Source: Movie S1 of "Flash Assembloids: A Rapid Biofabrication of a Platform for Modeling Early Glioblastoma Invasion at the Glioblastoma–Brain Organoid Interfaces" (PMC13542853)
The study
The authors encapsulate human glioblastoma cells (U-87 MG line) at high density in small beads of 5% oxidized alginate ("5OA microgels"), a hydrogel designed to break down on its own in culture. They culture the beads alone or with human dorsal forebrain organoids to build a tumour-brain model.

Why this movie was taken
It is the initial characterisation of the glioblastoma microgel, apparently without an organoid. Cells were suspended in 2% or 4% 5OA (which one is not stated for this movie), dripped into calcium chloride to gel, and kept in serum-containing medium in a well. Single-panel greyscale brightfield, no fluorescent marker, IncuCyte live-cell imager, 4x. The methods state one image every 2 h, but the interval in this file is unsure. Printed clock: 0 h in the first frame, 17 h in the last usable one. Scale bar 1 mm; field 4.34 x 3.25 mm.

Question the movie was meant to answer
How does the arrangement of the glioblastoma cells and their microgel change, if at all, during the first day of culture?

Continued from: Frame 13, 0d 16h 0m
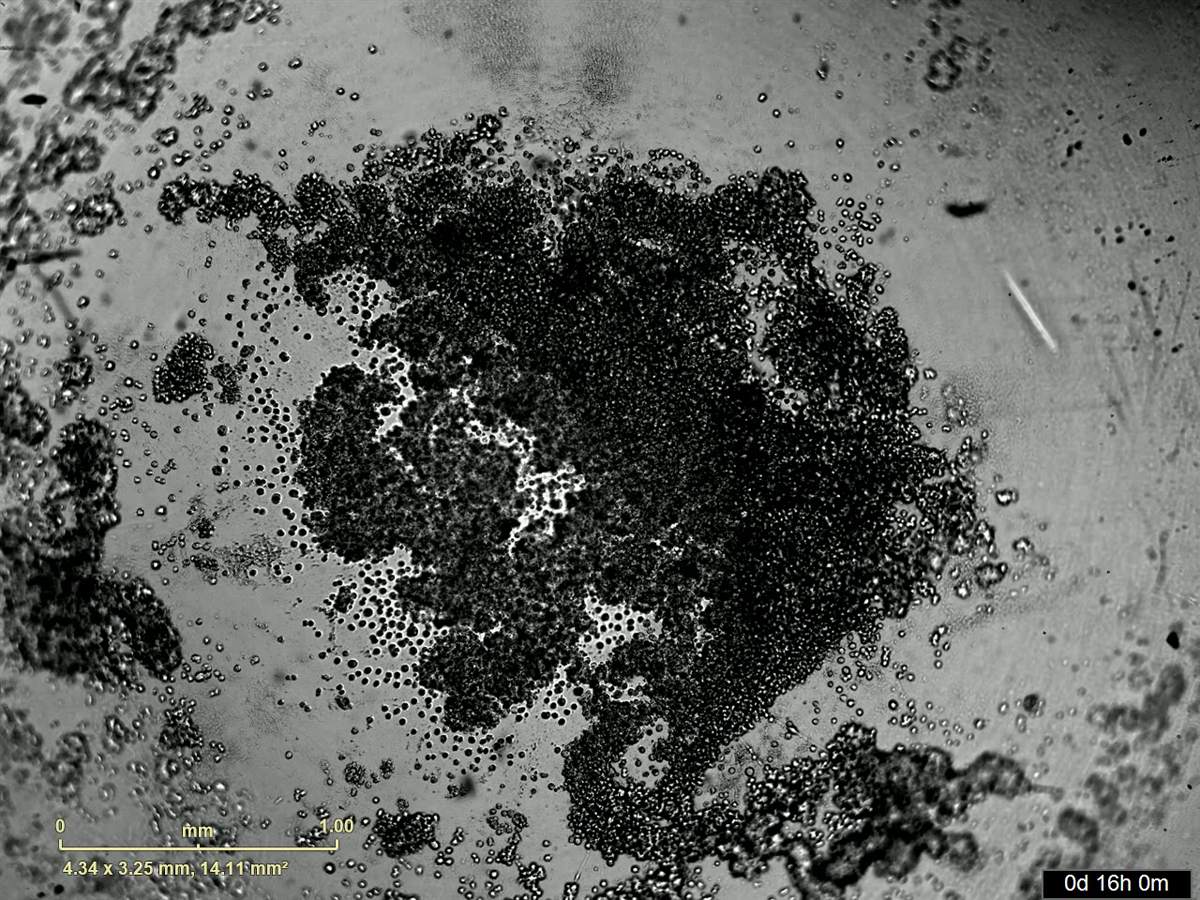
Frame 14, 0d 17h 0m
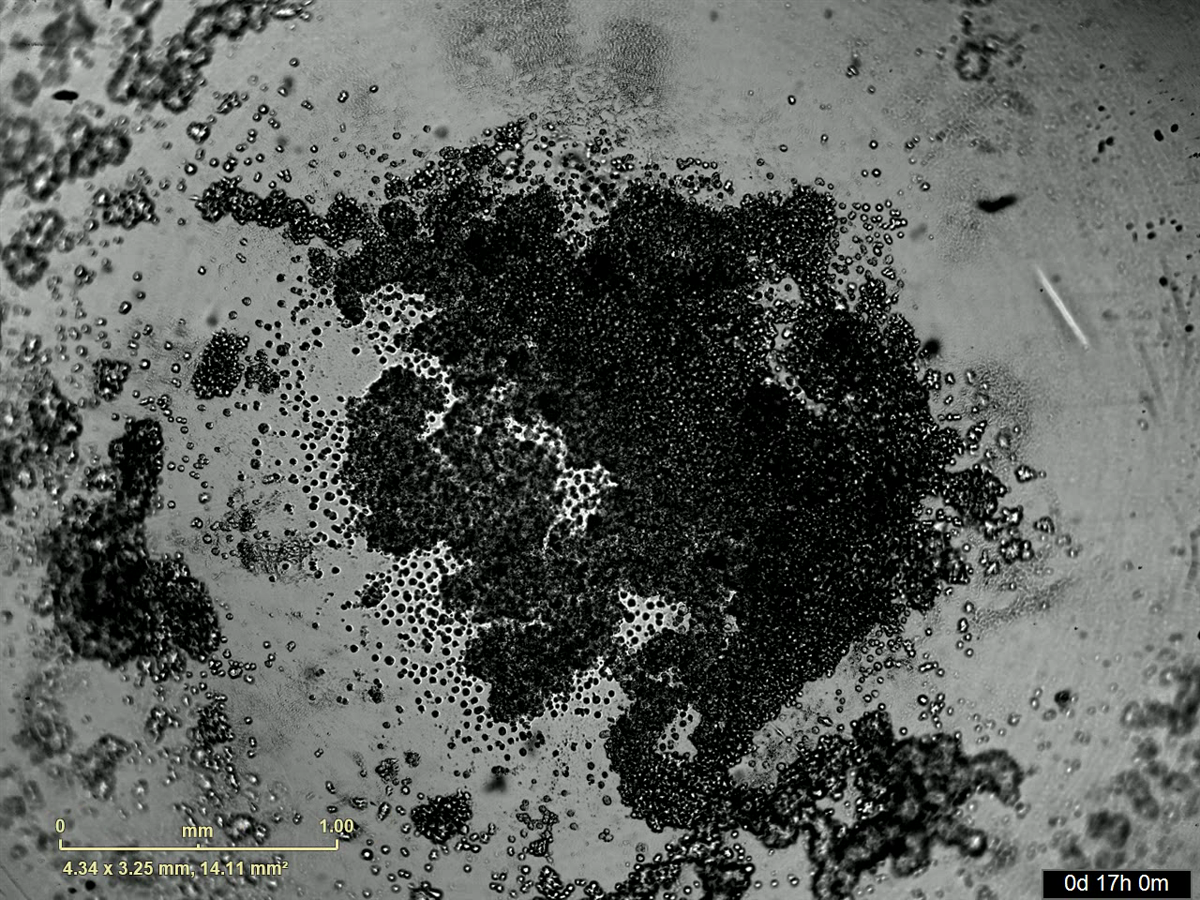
The glioblastoma network is still contracting at 17 h, but its outer parts move more slowly in this last hour. Corrected for another plate shift of roughly 110 µm, the block beside the flank cleft moves inward about 55 µm, compared with roughly 80 µm/h before, and the upper margin withdraws about 50-65 µm, roughly half its earlier hourly pace. A denser mass may resist further packing, but one interval cannot establish a lasting slowdown. The gap behind the outer flank narrows, while clumps at that edge are left behind.

The separate mass across the cleft condenses locally into a darker block, and a small clump tightens nearby, so gathering does not depend on the main mass. The island advances only about 20 µm, which weakens the evidence for a hidden tether.

Round cells remain stranded around the retreating block without clear spreading, most shifting by no more than a few micrometres, so single cells are not streaming in with it. The granular patches beyond the top edge grow stronger.

Over this first day, the microgel's cells have gone from a broad layer of separate cells to a compacting cohesive network, not yet a spheroid. Gel loosening followed by cell-cell adhesion and actomyosin pull best explains this. Actin and cadherin support comparable aggregation in other cell lines (PMC6361217), though the movie shows neither matrix nor molecules directly.

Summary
U-87 MG cells have little to grip in alginate, and an intact mesh holds neighbours apart. As 5OA loosens, cells can bind one another, probably through cadherins and integrins, and pull with actomyosin.

At 0 h thousands of round cells lie in a broad layer wider than most of the field, with no visible bead outline. They rearrange rapidly in the first hour, probably while settling. By 5 h clefts and many small holes have opened, as expected if the matrix yields throughout. By 10 h cells gather into clumps and strands around a branching central gap, while unconnected cells are stranded. By 14 h the network withdraws on several sides, and by 17 h it is a dense, lobed aggregate with smaller satellites. Visibly bare floor grows from roughly 3% of the field at 0 h to 11% at 10 h and 30% at 17 h.

Plate marks sit in nearly the same place at 10, 14 and 17 h, so net movement is real. The block beside the flank cleft moves roughly 20 µm/h from 5 to 10 h, about 75-80 µm/h from 10 to 16 h, then about 55 µm/h in the last hour. No compact spheroid forms.

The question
The movie answers partly. For cell arrangement the answer is clear: separate cells (0 h) split and perforate (5 h), gather into a network (10 h), then compact (14 and 17 h). The process is unfinished at 17 h, and stragglers show no clear spreading.

For the microgel, the answer is indirect. Alginate is nearly invisible here, and the bead may already have slumped at 0 h: the companion movie starts with an opaque, smooth-edged bead that collapses between 5 and 8 h. Holes and independent movement of blocks imply lost confinement, but not when the gel degraded, or whether it dissolved, fractured or shrank. Published work with stem cells supports oxidation as a cause: among several alginates, only 5OA beads decreased in size (PMC12697820). This single sample, of unstated concentration and without a non-oxidised control, cannot show that itself.

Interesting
1. Stranded cells on cleared floor look dark near the centre and bright or blurred farther out, so a curved well floor may explain the focal rings. Gravity could then assist gathering, but from 14 to 17 h most measured stragglers stay within a few micrometres while the neighbouring block moves more than 200 µm. Connected cells therefore do something single cells do not. Moderate confidence. Test: flat versus round non-adhesive wells, with blebbistatin.

2. Separate masses condense locally, and inward movement speeds up after 10 h, then eases. Cells may need time to build adhesions, or falling gel resistance may free them; crowding may later slow them. In other lines aggregation took about 12 to 30 h and was strongly reduced when actin assembly was blocked (PMC6361217). Moderate confidence in the pattern, low in cause. Test: track cells while adding alginate lyase early, or blocking N-cadherin or integrins.

3. Granular patches form and spread on cleared floor, one from about 13 h and others beyond the top edge by 16 h. The latter appear where the floor was bare at 14 h, so they are not simply imprints left by retreating gel. Settling debris, precipitate, shed matrix or microbial growth are possible. Low confidence. Test: fluorescent alginate with viability and DNA dyes and fibronectin staining, at higher magnification; this would also show whether stragglers are dead or merely unconnected.

